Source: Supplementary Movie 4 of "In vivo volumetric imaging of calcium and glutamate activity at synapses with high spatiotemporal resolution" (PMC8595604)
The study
The authors use two-photon microscopy through a cranial window in living mice to image dendrites and dendritic spines. They test adaptive optics (AO), which corrects light distortions caused by the sample, with a conventional (Gaussian) focus and an axially elongated (Bessel) focus.

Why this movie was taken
It records spontaneous activity, with no visual stimulus described, in the primary visual cortex of an awake, head-fixed mouse. Sparse neurons express the calcium sensor GCaMP6s (grey, brighter when calcium rises). It shows a single optical section, 128 × 100 µm, 220 µm below the brain surface, scanned with the Gaussian focus at 3.3 frames per second. Left: without AO; right: with AO. Aberrations of the microscope itself were corrected in both, and laser power was the same. Whether the two panels were recorded at different times is not stated, so events may not match between them. Many movie frames are repeats. No clock or scale bar is visible.

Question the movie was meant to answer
What calcium activity can be seen in dendrites and spines in one optical section, and does the view differ without and with AO?

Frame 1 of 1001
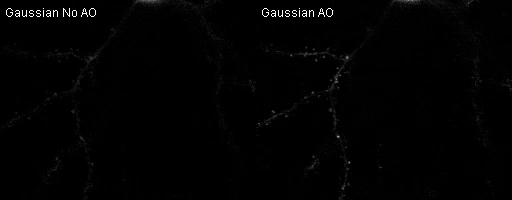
A neuron in layer 2/3 (inferred from the 220 µm depth) spreads dendrites through this optical section, apparently from a bright cell body or thick proximal process cut off at the field's edge. One dendrite gives off a side branch, then forks into two thinner daughters studded with spines; a fainter dendrite descends on the far side, probably lying partly out of focus.

In cortical pyramidal neurons, most spines receive an excitatory synapse. Glutamate opens AMPA and NMDA receptors, and calcium entering through NMDA receptors and voltage-gated channels can stay largely within the spine head, because the thin neck restricts diffusion. Back-propagating action potentials or dendritic spikes instead raise calcium along whole branches. GCaMP6s reports both, with a decay lasting about a second or more, so the recording can separate local synaptic input from branch-wide events as the awake mouse's cortex runs spontaneously.

The branches now look near rest, with dim shafts and no branch-wide calcium rise. A few spine-sized spots, notably on the descending daughter and at the first branch point, outshine their shafts, but one frame cannot distinguish activity from a larger head holding more sensor. With AO, individual spine heads stand apart from the shaft; without it, the same spines blur into a faint outline.

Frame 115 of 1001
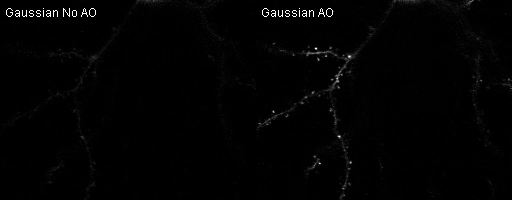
Spines on this neuron receive input at different moments, the pattern expected if separate presynaptic axons drive them, and the neuron has then probably fired. In the AO view, the spine-sized spot at the first branch point brightens well above its earlier level, partly fades and brightens again, so its signal includes real activity and not just a large head full of sensor. On the side branch, a spine on one flank flashes and dims, then two on the opposite flank light up; one of these is still bright now, joined by another neighbour. Their shaft stayed dim at first, so these calcium rises were largely confined to the heads, probably through NMDA receptors.

Shortly before this frame, calcium jumps about fourfold in the side branch, parent dendrite, both daughters and separate segment, and about twofold in the far-side dendrite and proximal structure. Recruitment on both sides of the arbor without a sideways shift fits back-propagating action potentials better than local summation. The branches are already dimming as calcium clears.

Without AO, the arbor shows no such surge. A spine just above the fork flashes early, and the one just below it later brightens modestly, so strong spine signals can survive there.

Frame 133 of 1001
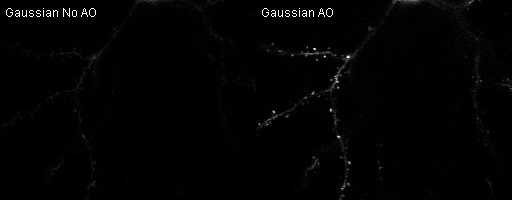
The neuron has probably fired again, more strongly, and the action potentials back-propagated into its dendrites. In the AO view, calcium from the previous event is still falling when it leaps almost together in the parent dendrite, side branch, both daughters and many of their spines, to about six times rest, while the proximal structure, far-side dendrite, separate segment and a hazy out-of-focus process brighten too. Such wide, synchronous recruitment fits voltage-gated calcium entry better than scattered synaptic input; a focus shift is less likely, since structures across the field brighten without blurring. The abrupt rise and slower decline match GCaMP6s kinetics.

The shafts have now dimmed again, but a spine just below the fork on the descending daughter stays clearly brighter than before, as does the one at the first branch point. They may have received glutamate around the spike: in layer 2/3 neurons, a back-propagating spike amplifies synaptic calcium by relieving magnesium block of NMDA receptors [PMC8979587]. They may also simply clear calcium more slowly.

Without AO, no matching surge is evident, possibly because that panel was recorded separately.

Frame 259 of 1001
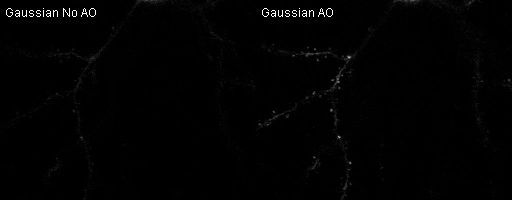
The neuron keeps firing in smaller probable spike events while single spines receive input at different moments. In the AO view, calcium rises nearly fourfold across both sides of the arbor soon after the last note, then two- to threefold several more times, always including the far-side dendrite and separate segment, as expected of back-propagating spikes. Between these events, two neighbouring spines on one flank of the side branch become bright together while their shaft is dim, then fade. The paired spines may share an axon or receive correlated inputs; one coincidence cannot show which. The spine just below the fork climbs and stays high through several of the branch-wide rises, then flashes again while its shaft falls. Slow clearance cannot explain that last rise, so a fresh, probably NMDA receptor-dependent input is more likely.

Without AO, single spines also flash: one partway down the descending daughter, then two in turn on the outward daughter. Later the parent dendrite, side branch, both daughters and far-side dendrite brighten together, about threefold, then dim, fitting back-propagating spikes, although a sideways shift accompanies the peak. None of the AO surges matches it in time, supporting separate recordings. Both views now show a largely quiet arbor.

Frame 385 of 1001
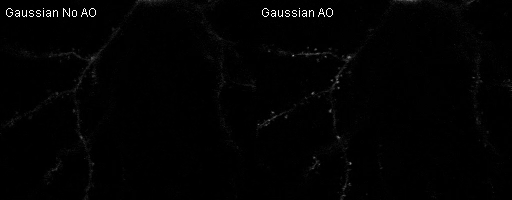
Without AO, the neuron has probably just fired again, weakly. After a mostly quiet stretch, its parent dendrite, side branch and both daughters now brighten together, to about twice rest, and so do the far-side dendrite and the separate segment below. As before, this spread suggests voltage-gated calcium entry during back-propagating spikes, although a sideways jerk just before it means an axial shift could add to it. Earlier in this view, the first branch point and then the spine just below the fork brighten briefly while their shafts stay dim, probably from synaptic input. Aberration therefore weakens spine signals without hiding them all.

With AO, input keeps moving among different spines. One spot far out on the side branch flashes and fades as another nearer the first branch point brightens for longer. Next, a spine on the parent dendrite just above the fork flashes and falls, with little shaft response. A spine near the outer end of the outward daughter then flares, while all branches, including the far-side dendrite, rise less than twofold, perhaps a single spike or a small depth change. Now a single side-branch spine stands out while the parent shaft dims. The mismatch with the other panel again suggests separate recordings.

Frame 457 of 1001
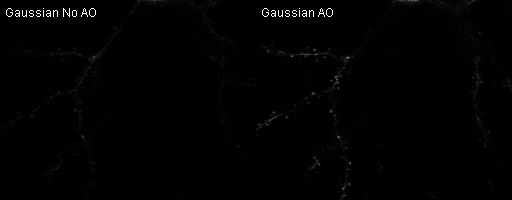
Several synapses on different branches have been active together, and the neuron has then gone quiet. In the AO view, spines on the parent dendrite just above the fork, one on the outward daughter just past it and one on the lower descending daughter flare at about the same time, far above their shafts, and the first branch point brightens too. Separate axons firing together probably drove NMDA receptor-dependent entry into these heads.

The parent dendrite and both daughters brighten modestly with them, by about half, while the far-side dendrite and proximal structure rise only slightly. This suggests summed depolarization centred on this arbor rather than a field-wide surge, though a weak back-propagating spike remains possible. The spines and shafts then fall back together; one spine just above the fork brightens once more by itself before the arbor settles.

Without AO, the branch-wide signal from the probable spike drains away across the arbor and stays low, as expected when calcium is cleared and GCaMP6s releases it. No cluster of spine flashes appears there.

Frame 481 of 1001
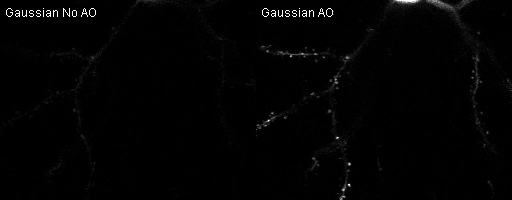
The neuron has probably fired a strong burst of action potentials, since its calcium rises far higher than in the earlier branch-wide events, to roughly 13 times rest. In the AO view, the parent dendrite, side branch, both daughters, far-side dendrite and nearly every visible spine light up almost at once from near rest. Back-propagating spikes opening voltage-gated channels fit best, although a dendritic spike could add to them. The signal stays near its peak for several frames before falling, as expected if the spikes continue for a while; parts of the arbor reach the top of the display range, so the true peak may be higher.

The hazy, out-of-focus process brightens strongly, crossing the descending daughter to reach the separate segment. That segment is therefore probably another branch of this same neuron, dipping through the section.

Calcium then declines more slowly than it rose. Thin shafts fade nearly to rest, while the thick structure at the field's edge remains very bright, probably because its larger volume per membrane area slows extrusion. Several spines on the descending daughter still outshine their shaft, through added synaptic input or slower clearance.

Without AO, the arbor stays quiet, again suggesting separate recordings.

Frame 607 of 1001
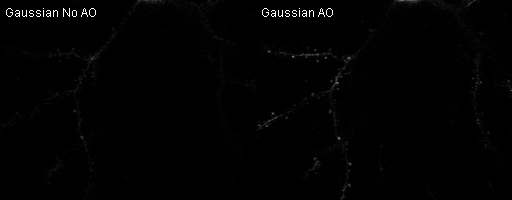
The neuron has cleared the calcium left by its probable burst and later fires again, weakly. In the AO view, shafts and spines fall together. The spot partway down the descending daughter remains brighter than its shaft long afterwards, so a large head holding more sensor probably explains part of its contrast. The thick proximal structure also loses its intense signal, as expected if its calcium clears last, although slight tissue movement at the field's edge could add to this.

A side-branch spine then flashes and fades while its shaft barely changes, fitting a local synaptic input. Later, the parent dendrite, both daughters, side branch, separate segment and hazy process brighten together, two- to threefold, and the far-side dendrite slightly more, before all fade. Without a sideways shift, this is probably a small back-propagating event. A spine toward the side branch's outer end now stands out.

Without AO, the neuron has probably fired too: the parent, both daughters and far-side dendrite surge together, first during a sideways jerk and then more strongly, with a smaller rise following. One spine on the outward daughter near the fork outshines its shaft during that surge, possibly adding synaptic entry to spike-driven calcium. Afterwards, the spine just below the fork and one on the lower descending daughter flash together over quiet shafts.

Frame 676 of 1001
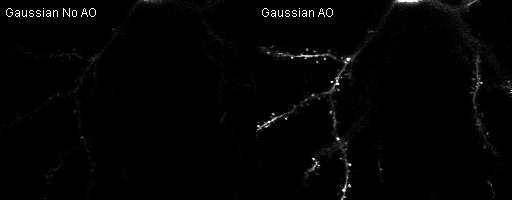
The neuron has probably fired again in two steps, the second a large burst still under way. In the AO view, calcium first rises about threefold in the parent dendrite, side branch, both daughters, separate segment and hazy process, and about fourfold in the far-side dendrite. It partly falls, then climbs steeply in all of these, in the proximal structure and in most visible spines. Recruitment of branches on both sides of the arbor favours back-propagating action potentials over a local dendritic spike, and the repeated rise of the hazy process with the separate segment strengthens the case that they belong to this neuron. Spines that outshine their shafts may add synaptic entry, or simply respond strongly in a small volume.

Before this, a spine near the lower end of the descending daughter lights up, followed by one on the parent dendrite just above the fork; both then fade with little shaft response. This lower spine is not the one that flared in the earlier cluster but a neighbour further down. The first branch point also begins to brighten before the branches do. These inputs did not visibly trigger the burst, whose drive probably arrived largely at synapses outside this section.

Without AO, the arbor stays quiet, still consistent with separate recordings.

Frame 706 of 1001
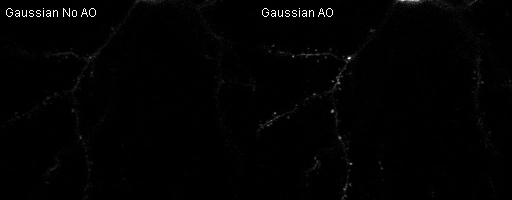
The neuron's large burst has ended, and its dendrites are clearing the calcium. In the AO view, calcium climbs to a peak just after the last note, about sevenfold above rest, then drops steeply and tails off more slowly across the parent dendrite, side branch and both daughters. Pumps and exchangers probably remove it, with GCaMP6s unbinding stretching the visible decay. The hazy process and far-side dendrite fade early, while the thick proximal structure stays bright, as after the earlier strong burst.

Spines do not all follow their shafts down. The spine cluster on the parent dendrite just above the fork outlasts its shaft before fading. The spine just below the fork on the descending daughter brightens again as its shaft keeps dimming, then falls; the first branch point, having dimmed, is now brighter. Slow clearance cannot produce such rebounds, so fresh synaptic input is likely, although slight focus movement could contribute.

Without AO, the first branch point flashes and fades while the shafts change little, probably a local synaptic input; the arbor itself brightens only slightly, too little to call a spike.

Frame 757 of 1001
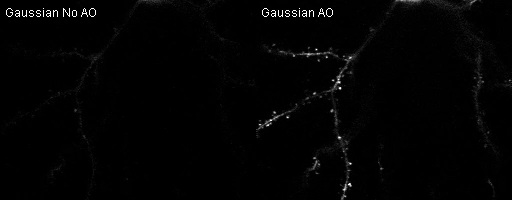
The neuron has probably fired again in the AO view, in two moderate steps. From near rest, calcium rises to about three times rest in the parent dendrite, side branch, both daughters and separate segment and somewhat higher in the far-side dendrite, dips, then rises again to a similar level. The hazy process brightens too, fitting back-propagating action potentials, but each rise is less than half the size of the last large burst, so fewer spikes are likely. Many spines stay bright now, and the one just above the fork gains on its shaft, perhaps through added synaptic entry.

Before this, the first branch point flares, then fades. A spine near the lower end of the descending daughter lights up while its shaft stays dim and remains bright until the branches rise, suggesting repeated input to one synapse. During that time, the spine just above the fork also flashes over a quiet shaft. Whether these inputs helped trigger firing is unknown.

Without AO, the neuron has probably fired twice. Just after the last note, calcium leaps between four- and fivefold across both sides of the arbor, including the hazy process, in the strongest event seen in this view; a second surge of about threefold follows. Both are over before the AO rise peaks, and the mismatch again favours separate recordings.

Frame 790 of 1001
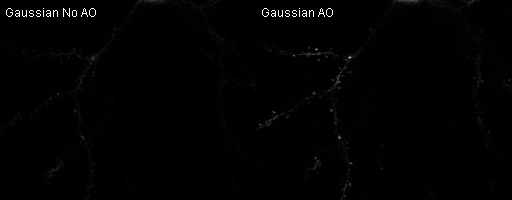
The neuron is clearing calcium after its last probable spikes, with no clear new branch-wide event in the AO view. The arbor briefly shifts at first: the parent dendrite dims while the far-side dendrite sharpens, then both recover, opposite changes that point to depth rather than calcium. The parent dendrite, both daughters, side branch and their spines then dim and level off near rest, as expected when pumps and exchangers remove calcium and GCaMP6s releases it. The spines just above the fork and the one near the lower end of the descending daughter now fall with their shafts, so no continuing input is needed to explain them.

The first branch point behaves differently: it recovers with the arbor, dims, then flares even more strongly while neighbouring shafts stay dim, and fades again. Such a rebound suggests repeated input to a spine there, probably through NMDA receptors. One side-branch spine also stays brighter than its shaft, perhaps only because it clears slowly or holds more sensor.

The proximal structure brightens after the last note, then fluctuates, as tissue movement at the field's edge would also produce.

Without AO, the branches show only small fluctuations, too weak to call a spike, but the spine just below the fork flashes, fades and brightens again, probably from synaptic input.

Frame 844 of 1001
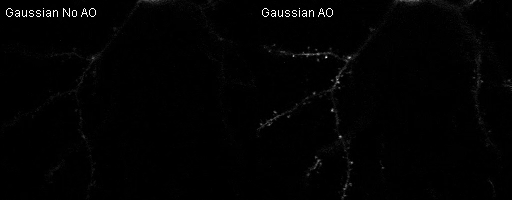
The neuron has probably just started firing again in the AO view. From near rest, calcium rises together in the parent dendrite, side branch, both daughters, far-side dendrite and separate segment, and the hazy process becomes more visible. This spread fits back-propagating action potentials, and the rise may still be under way.

Before this, two spines on different branches are active together while their shafts stay dim: one on the side branch and the one just below the fork on the descending daughter. Both then fade, probably after synaptic input that triggered no visible spike. Later, a spine on the side branch's opposite flank, nearer the first branch point, starts to brighten before the branches do and now far outshines its shaft. Synaptic calcium entry probably adds to the spike signal there, but its timing does not show that it caused firing.

Without AO, both sides of the arbor surge at least twice, first between two- and threefold and then slightly less, each fading quickly; these are probably separate spikes. The first branch point then brightens briefly over quieter shafts. That arbor is quiet during the present AO rise.

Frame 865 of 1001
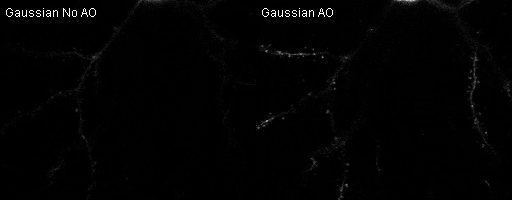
The neuron's latest AO event grows to about four or five times rest, larger than the last pair of rises but smaller than its strongest bursts. Calcium soon peaks in the parent dendrite, side branch, both daughters, far-side dendrite, separate segment and hazy process, again fitting back-propagating spikes. It then falls steeply as clearance and GCaMP6s unbinding proceed, with the spine just below the fork outlasting its shaft. A later, modest rise on both sides of the arbor could be one weak spike or a small focus change.

The newest change is probably tissue movement in the awake mouse, not calcium. The whole arbor shifts sideways; the parent dendrite and upper descending daughter fade abruptly while the far-side dendrite sharpens, showing more of its spines, and the proximal structure brightens. The section has probably shifted in depth, as in similar brief jerks earlier, so these opposite changes cannot be read as branch-specific activity. In other studies, depth shifts of a few micrometres during behaviour likewise change the brightness of small synaptic structures [PMC7318612].

Without AO, the arbor mostly shows small fluctuations; one brief rise to about twice rest is too isolated to call a spike with confidence.

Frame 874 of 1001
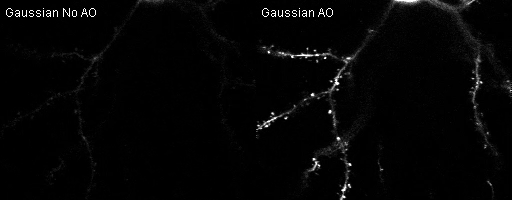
The neuron has probably fired one of its largest bursts in the AO view, right after the tissue movement. The arbor first moves back into the section as the parent dendrite and both daughters reappear. Calcium then jumps almost at once to about nine times rest in these branches, the side branch, far-side dendrite, separate segment, hazy process and proximal structure. A focus change alone would not brighten both sides together, so back-propagating spikes fit better. In other studies, locomotion increases activity in many excitatory neurons of mouse visual cortex during visual stimulation, and in fewer in darkness [PMC5030095], so movement and firing could be linked. However, similar jerks earlier in this recording came and went without a burst, so the order here may be chance.

Decline has already begun, slower than the rise. The hazy process and thin shafts fade, while large spines on the outward daughter past the fork and on the descending daughter stay well above their shafts, through slower clearance, more sensor or added synaptic entry.

Without AO, the arbor shows only a brief, small rise.

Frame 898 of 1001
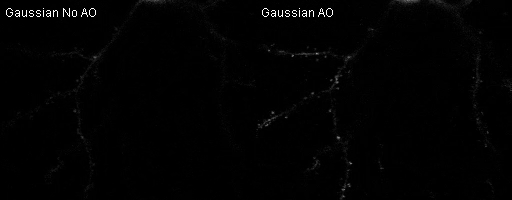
The neuron is clearing calcium after its large burst. In the AO view, shafts lose most of their signal quickly, then fade slowly. The hazy process nearly vanishes early and the thick proximal structure dims last, the same order as after earlier bursts.

Two modest rises interrupt this decline. In the first, the parent dendrite, both daughters, separate segment and far-side dendrite all brighten again, so a weak back-propagating spike is possible. In the second, the far-side dendrite hardly responds, so summed local input or a small depth shift could explain it. As the shafts then fade, a spine far out on the outward daughter briefly brightens, which suggests fresh synaptic input. The spine just below the fork now falls close to its shaft, so slow clearance is enough to explain its earlier persistence.

Without AO, the parent dendrite, both daughters and far-side dendrite brighten together, nearly threefold, then fade, probably after back-propagating spikes. The first branch point brightens slightly beforehand and outlasts the shafts, and the spine just below the fork also stands out, so strong spine signals can survive aberration.

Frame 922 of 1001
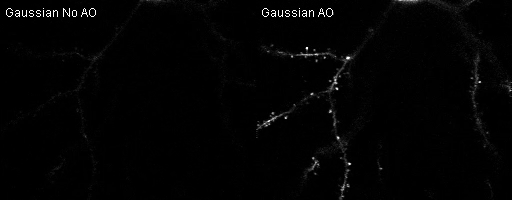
The neuron has probably fired again in the AO view, in two steps. Calcium first rises about twofold in all visible branches and falls back, then jumps to about three times rest in the parent dendrite, side branch, both daughters, far-side dendrite and separate segment, and the hazy process reappears. This recruitment on both sides again fits back-propagating spikes, although the event is far smaller than the last large burst.

Before this, a spine on the parent dendrite just above the fork flashes and fades with little shaft response. The first branch point then brightens over a longer period while the branches stay near rest, and is still bright when they surge. Repeated input to a spine there would explain the sustained rise, but its timing does not show that it triggered firing. During the second step, a neighbour of the flashing spine and a side-branch spine far outshine their shafts, although neither stood out beforehand. Synaptic entry coinciding with the spikes could add to their signal, or they may simply respond strongly.

Without AO, the arbor fades toward rest with only small fluctuations.

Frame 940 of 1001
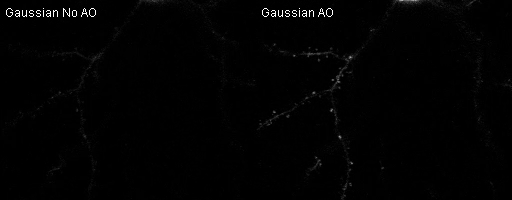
The neuron's latest probable spike event is ending, and its dendrites are clearing the calcium. In the AO view, the parent dendrite and first branch point hold near peak briefly while the far-side dendrite already dims, so the event had largely peaked at the last note. Calcium then declines across the arbor; the hazy process and far-side dendrite fade almost to rest while the thick proximal structure stays brighter than rest, fluctuating as it fades.

One abrupt dip and recovery, shared by both sides of the arbor and the proximal structure, coincides with a sideways jerk and is probably tissue moving briefly out of the section, because clearance would not reverse so quickly.

The spines just above the fork and the bright side-branch spine lose most of their excess with the shafts, so a strong response to the spikes is enough to explain them. The first branch point outlasts its neighbours before fading, through slower clearance or continuing input.

Without AO, the arbor stays quiet.

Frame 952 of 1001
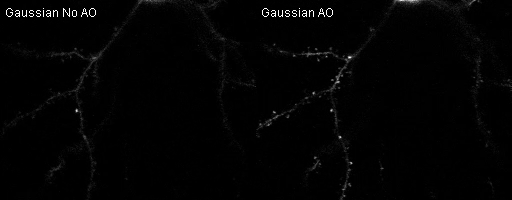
The neuron has probably fired again in the AO view. The parent dendrite and both daughters first dim while the far-side dendrite becomes slightly more distinct and the arbor shifts a little, so brief tissue movement probably adds to clearance in that dip. Calcium then surges to about four times rest in these branches, the side branch, far-side dendrite and separate segment, and the hazy process reappears; brightening on both sides favours back-propagating spikes over refocusing alone. A small shift comes before firing here, but such movements recur through the recording, mostly without a burst, so the order does not link them.

The shafts are already dimming as calcium clears. The first branch point and a spot partway down the descending daughter still far outshine them, through synaptic entry, slower clearance or more sensor.

Without AO, the arbor brightens weakly at first, then clearly in both daughters and the far-side dendrite, probably a separate spike. The spine just below the fork flares far above its shaft late in this rise, suggesting added synaptic entry.

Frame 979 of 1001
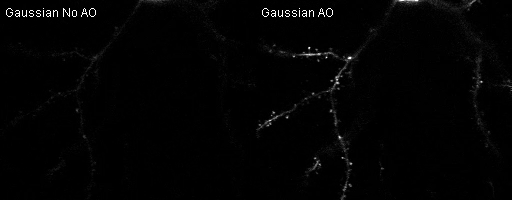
The neuron has probably begun another burst in the AO view. After the previous event clears, calcium jumps in the parent dendrite, side branch, both daughters, far-side dendrite, separate segment and proximal structure. This recruitment on both sides again fits back-propagating spikes, and the signal may still be climbing.

The arbor was not silent in between. A side-branch spine close to the first branch point brightens while its shaft stays dim, as does the first branch point itself, probably from fresh synaptic input. A modest rise then spreads through the daughters and separate segment before dimming, perhaps a weaker spike, although a small depth shift could contribute. Just before the present surge, a spine on the side branch's opposite flank brightens ahead of the shafts. In the surge itself, the side-branch shaft and the outer part of the outward daughter brighten strongly along with their spines, so the response is not confined to single synapses.

Without AO, the spine just below the fork stays bright as its shaft fades, then falls, and brightens once more with a brief, small rise of the branches, so it has probably received fresh input. The arbor there is quiet during the AO burst.

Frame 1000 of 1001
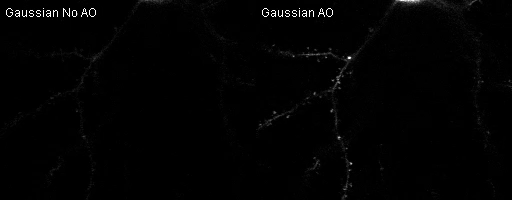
The neuron's latest probable burst grows larger and then subsides, confirming that calcium was still rising at the last note. In the AO view, calcium soon peaks at about eight times rest, in every visible branch on both sides of the arbor. The hazy process brightens strongly where it joins the separate segment, again fitting back-propagating spikes. Most visible spines rise and fall with their shafts, so spike-driven entry through voltage-gated channels is enough to explain them.

Clearance then takes over, slower than the rise. The hazy process and far-side dendrite fade early, the thin shafts sink toward rest, and the thick proximal structure stays bright, as after the other large bursts. The first branch point holds its signal while adjoining shafts dim, dipping only when the tissue shifts again. Continuing synaptic input could sustain it, as could slow clearance or more sensor.

Without AO, the arbor stays quiet with only small fluctuations, again consistent with separate recordings.

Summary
A probable layer 2/3 neuron receives excitatory input on dendritic spines. Synaptic calcium can stay within one spine head, while action potentials spreading back into the dendrites raise calcium along whole branches. GCaMP6s reports both, with slow decay. Times are frame numbers; if each recorded frame fills two movie frames, as the stated 3.3 frames per second and the lack of repeats in every second frame suggest, the recording lasts about 150 s. The paper's volume movie of the same field shows these dendrites radiating from one bright structure, so they belong to one neuron.

With AO, single spines flashed over dim shafts at different moments throughout. Branch-wide rises, probably from spikes, were frequent and graded. Five reached at least six times rest (peaks near frames 119, 463–467, 679, 869 and 981; the largest about 13-fold). Eight more reached three to five times (near 111, 141, 667, 749, 757, 847, 921 and 947), with smaller ones between (189–241, 579, 881–885, 915). Each rose fast and declined more slowly, and thin branches usually faded before the thick proximal structure.

Without AO, probable spikes came at other times (near 217, 385, 513–535, 707, 739, 799, 821, 885 and 953). Neither activity nor tissue movement was correlated between the panels, so they were almost certainly recorded separately.

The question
The movie answers it partly. One section shows spine-confined flashes, branch-wide surges of different sizes and their clearance. With AO, resting shafts and spines on the main branches are about two to two-and-a-half times brighter, and spine heads separate from shafts at rest (frame 1), during surges (757) and in decline (898, 1000), so many local events can be assigned to individual spines. Without AO, the same arbor is dimmer and blurred, yet branch-wide surges survive and a number of strong single-spine flashes remain visible (137, 165, 205, 303, 553, 685, 761, 885, 953). The gain is clear, but its size is uncertain, because the two sections lie at slightly different depths: the hazy process is sharper without AO. Different event counts cannot be credited to AO, because activity differed between recordings. Spikes and synaptic input are inferred, since neither voltage nor glutamate was measured.

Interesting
First, AO firing comes in two active stretches (111–241 and 667–981), separated by a long quiet one broken mainly by the largest burst (459–481) and a small event (579). Brief sideways jerks, which dim the parent dendrite and sharpen the far-side one, recur about every 24 frames, and branch-wide events follow them no more often than chance. Slow changes in arousal could still group the firing; confidence is low from one recording. Track pupil and running during longer recordings, with a calcium-insensitive marker to correct depth shifts.

Second, the first branch point flares repeatedly between bursts (61–101, 715–729, 777, 905–915) and is very bright at frame 1000. A spine there may receive frequent input, or clear calcium slowly; several dendrites converge there in the volume movie, so overlap is also possible. I am fairly confident in its local activity, less in its cause. Image iGluSnFR with a red calcium sensor, and resolve the spine in a z-stack.

Third, a spine just above the fork and one near the lower end of the descending daughter are active together over quiet shafts twice (623–631, 733–737). The earlier cluster near 407 involved a different lower spine. The pair may share an axon or correlated inputs. Confidence is low, since the lower spine stays bright for long periods and chance overlap is likely. Test coincidence against shuffled events, then trace their axons by electron microscopy.

